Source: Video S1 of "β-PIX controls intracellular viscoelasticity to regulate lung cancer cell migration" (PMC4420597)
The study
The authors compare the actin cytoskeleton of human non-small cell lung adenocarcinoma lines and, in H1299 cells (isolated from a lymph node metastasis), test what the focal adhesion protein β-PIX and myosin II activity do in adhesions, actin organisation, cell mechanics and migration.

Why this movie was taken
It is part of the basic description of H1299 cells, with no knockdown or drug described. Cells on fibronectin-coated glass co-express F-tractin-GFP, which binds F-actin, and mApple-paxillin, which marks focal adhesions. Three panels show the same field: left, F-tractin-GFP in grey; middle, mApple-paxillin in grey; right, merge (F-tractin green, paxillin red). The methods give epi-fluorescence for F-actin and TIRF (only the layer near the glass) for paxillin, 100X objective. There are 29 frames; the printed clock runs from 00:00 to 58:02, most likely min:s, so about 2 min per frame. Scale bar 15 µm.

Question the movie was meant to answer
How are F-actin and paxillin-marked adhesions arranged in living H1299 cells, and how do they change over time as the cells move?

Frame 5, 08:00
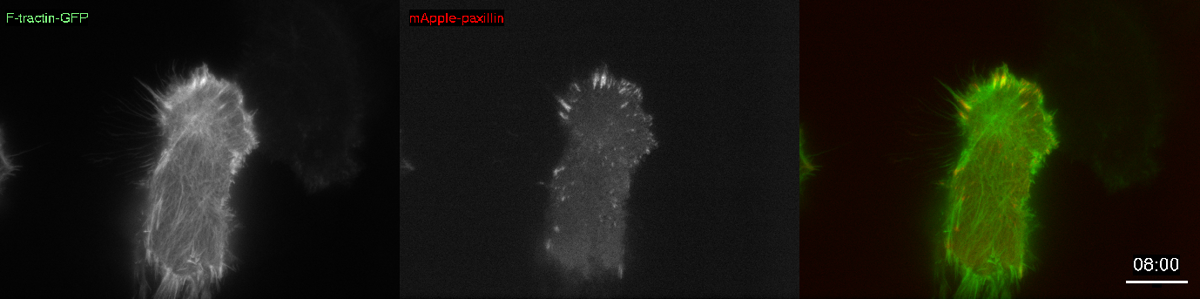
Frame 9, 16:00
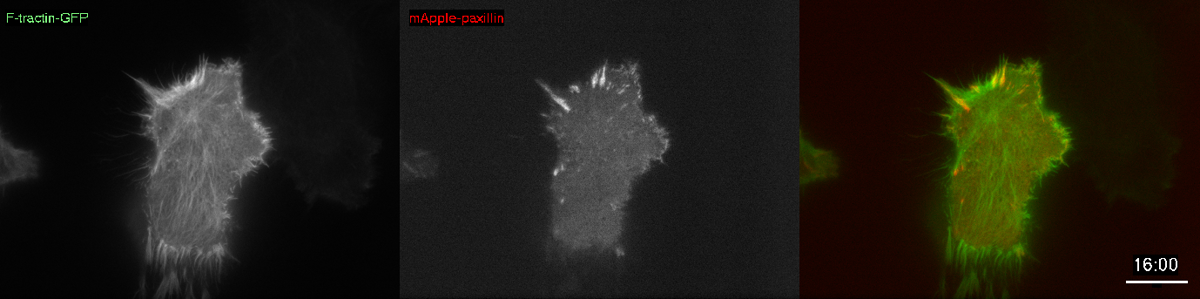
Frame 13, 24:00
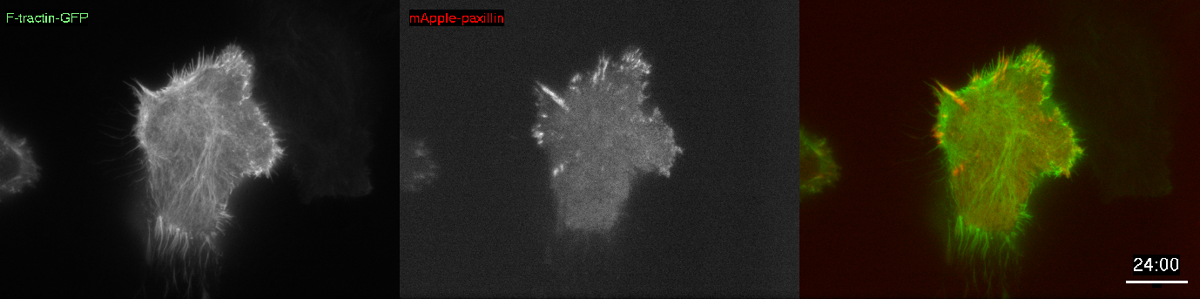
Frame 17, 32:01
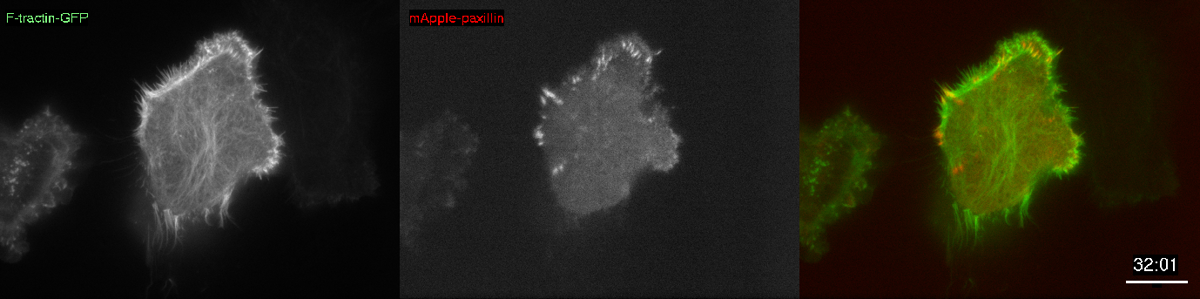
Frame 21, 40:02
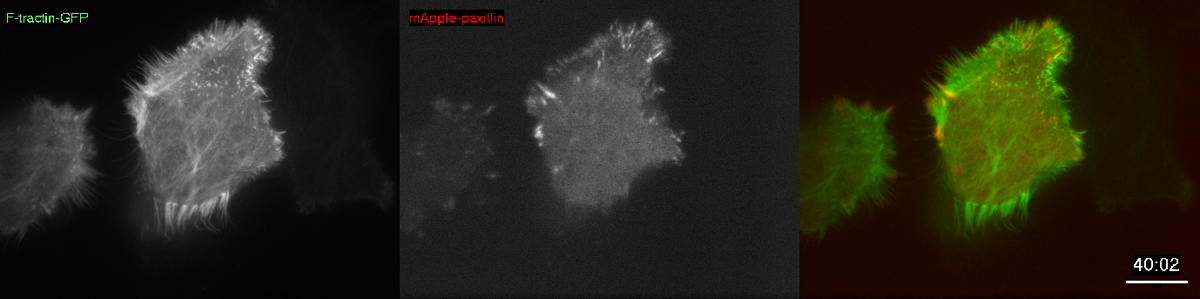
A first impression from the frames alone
An actin fibre stays at the former adhesion site long after paxillin fades and the rear moves away. Seen: the large low left-flank paxillin plaques fade by about 16 min. From 12:00 a thick upright actin fibre lies at nearly the same place on the glass. As the rear rises it becomes a thin isolated fibre or pair, still visible at 26:01-38:01 below and to the side of the retreating margin. Known: retraction fibres can remain attached through integrins after other adhesion proteins leave. Inference: the old adhesion may leave a paxillin-poor anchor that holds an actin remnant for more than 20 min, tying the unexplained rear fibres to specific earlier plaques. Position match is by eye from the sheets.

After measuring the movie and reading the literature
Dismantled rear adhesions leave faint paxillin footprints
As this one lung cancer cell pulls its rear forward, an actin strand stays fixed for about half an hour over one dismantled adhesion, and all four bright rear adhesions that the cell edge clearly passed left a faint trace of the adhesion protein paxillin on the glass, at two sites with almost no actin.

No integrin, membrane or tension was imaged, and the only other movie is unlabelled, so everything here comes from one cell and the mechanism is untested.

As the central cell withdraws its rear, actin fibres trail from the margin. A large paxillin plaque at the lower left flank loses its core from about 2.8 to 0.4 times the cell-body level by 16 min, starting before the margin passes; another flank adhesion stays bright. From 12:00 to 36:01 an actin fibre stands at the same place on the glass. No distance-matched rear position does as well (0 of 92; 0 of 120), though simple sideways shifts are weak in frames 9-10. At 38:01 it swings away and by 40:02 it has left the plaque core. The observation is confirmed.

The general reading is narrower than proposed. Such a fibre occurs at 1 of 4 testable plaque sites. Most rear fibres have no bright plaque beneath them, and none is fixed through the second plaque's core. Nor is the anchor paxillin-free: a faint foot remains 2-4 µm outward of the first plaque's core, where the fibre pivots. A thin line continues outward, so a further anchor is possible.

A systematic check then changed the picture. At 4 of 4 plaque sites the margin clearly passed, averaged frames show residual paxillin above all matched late positions (0 of 108, 147, 138 and 107). Two are clear and two weak; the right corner is marginal in some averages. A further site, testable in one frame, showed no residue. At the two right-hand sites almost no actin remains, which argues against bleed-through. The merge channel agrees, and tests for compression ghosts are negative. Against it, in single frames other rear boxes often match the first foot.

Best explanation: incomplete adhesion disassembly leaves trace paxillin on the glass, and at one site this remnant probably pins an ordinary retraction fibre. Seen are position, persistence and residual label; inferred are integrin binding and force. Shed membrane or prior debris remain rivals.

The paper's text on this movie mentions only disassembly and retraction; Figure 1B shows the cell with unmarked rear fibres. The nearest paper I opened shows an integrin scaffold outlasting paxillin and describes paxillin-negative retraction fibres (PMC10920918). Another shows weak paxillin puncta on mitotic retraction fibres (PMC9106588). What remains new is trace paxillin at followed interphase rear adhesions, with and without actin. The final search could not run. I call it a new case of a known kind, of modest interest. Co-imaging integrin, membrane and paxillin over many rear plaques would decide.

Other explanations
1. Fibre at P1 is over a plaque by chance (0.25). For: about 6-9 fibres at the rear in rows 240-265, weak ranks in frames 9-10, 1 of 4 sites only. Against: same x for 13 frames, 0 of 92 and 0 of 120 matched positions.
2. GFP bleed-through or a fibre lying close to the glass (0.1). For: a pooled paxillin-on-actin slope was ambiguous; P1 and P2 have actin. Against: P5 and P6 keep paxillin with actin near zero; P1 core in frames 18-19 has more actin but less paxillin than the foot.
3. Video-compression ghost of the old plaque (0.05). For: faint signals at old bright places in a compressed movie. Against: noise is uncorrelated between frames (-0.02 to 0.06); outside the four sites early and late images correlate 0.004; residue is offset from the core; merge panel agrees.
4. Pre-existing red debris on the glass where adhesions happened to form, or membrane shed there (0.2). For: spots last to the last averages and need no actin. Against: P1 foot had no distinct spot in frames 4-5. Shed membrane is a version of the remnant reading.
5. Anchor lies further out than the foot (0.25). For: thin line to y about 296. Against: pivot near y 256-261 in frame 20.
6. Stage drift (under 0.02): stable adhesion.

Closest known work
PMC10920918 (Nat Commun 2024; passages opened), nearest: live TIRF shows paxillin lost from focal adhesions while beta5 integrin stays over 105 min; retraction fibres are described as integrin-anchored, paxillin-negative, and left as footprints. Same: incomplete disassembly and a lasting anchor. Differs: that remnant is defined by integrin and stonin1 with no paxillin, in myoblasts. Left as new here: trace paxillin remaining at 4 of 4 followed rear adhesions, with and without actin.
PMC9106588 (Nat Cell Biol 2022; passages opened): weak kindlin, talin and paxillin puncta along actin in mitotic retraction fibres, seen after enhancement. Same: trace paxillin on retraction fibres. Differs: mitotic HeLa cells, not tied to followed rear plaques.
PMC4420597 (source; opened): disassembly and retraction only.
PMC3272802 (review; passages opened): rear adhesion turnover, no remnant in passages read.
PMC7614879 (not opened; abstract): mitotic retraction fibres as memory of interphase shape.
Lead from memory, not found in search: integrin persisting in rear fibres after paxillin disperses. A last search for paxillin footprints was refused because searches had run out, so novelty of the footprint is weakly tested.

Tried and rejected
Drift: rejected. Bleaching or display scaling as cause of plaque loss: rejected by cell-body normalisation and the stable adhesion. Pooled bleed-through slope: ambiguous, replaced by actin-poor sites. General rule that plaques seed lasting fibres: not supported, 1 of 4. Anchor directly under P1's core: not supported by the pivot. Paxillin-free anchor: not supported. My first draft's claim that the second plaque leaves nothing: wrong for paxillin, which remains there. My first null used empty glass and was too easy; single-frame ranks in the rear area are weaker, so I rely on time averages with matched nulls. Compression ghost: tested, not supported. Video S2: not informative.

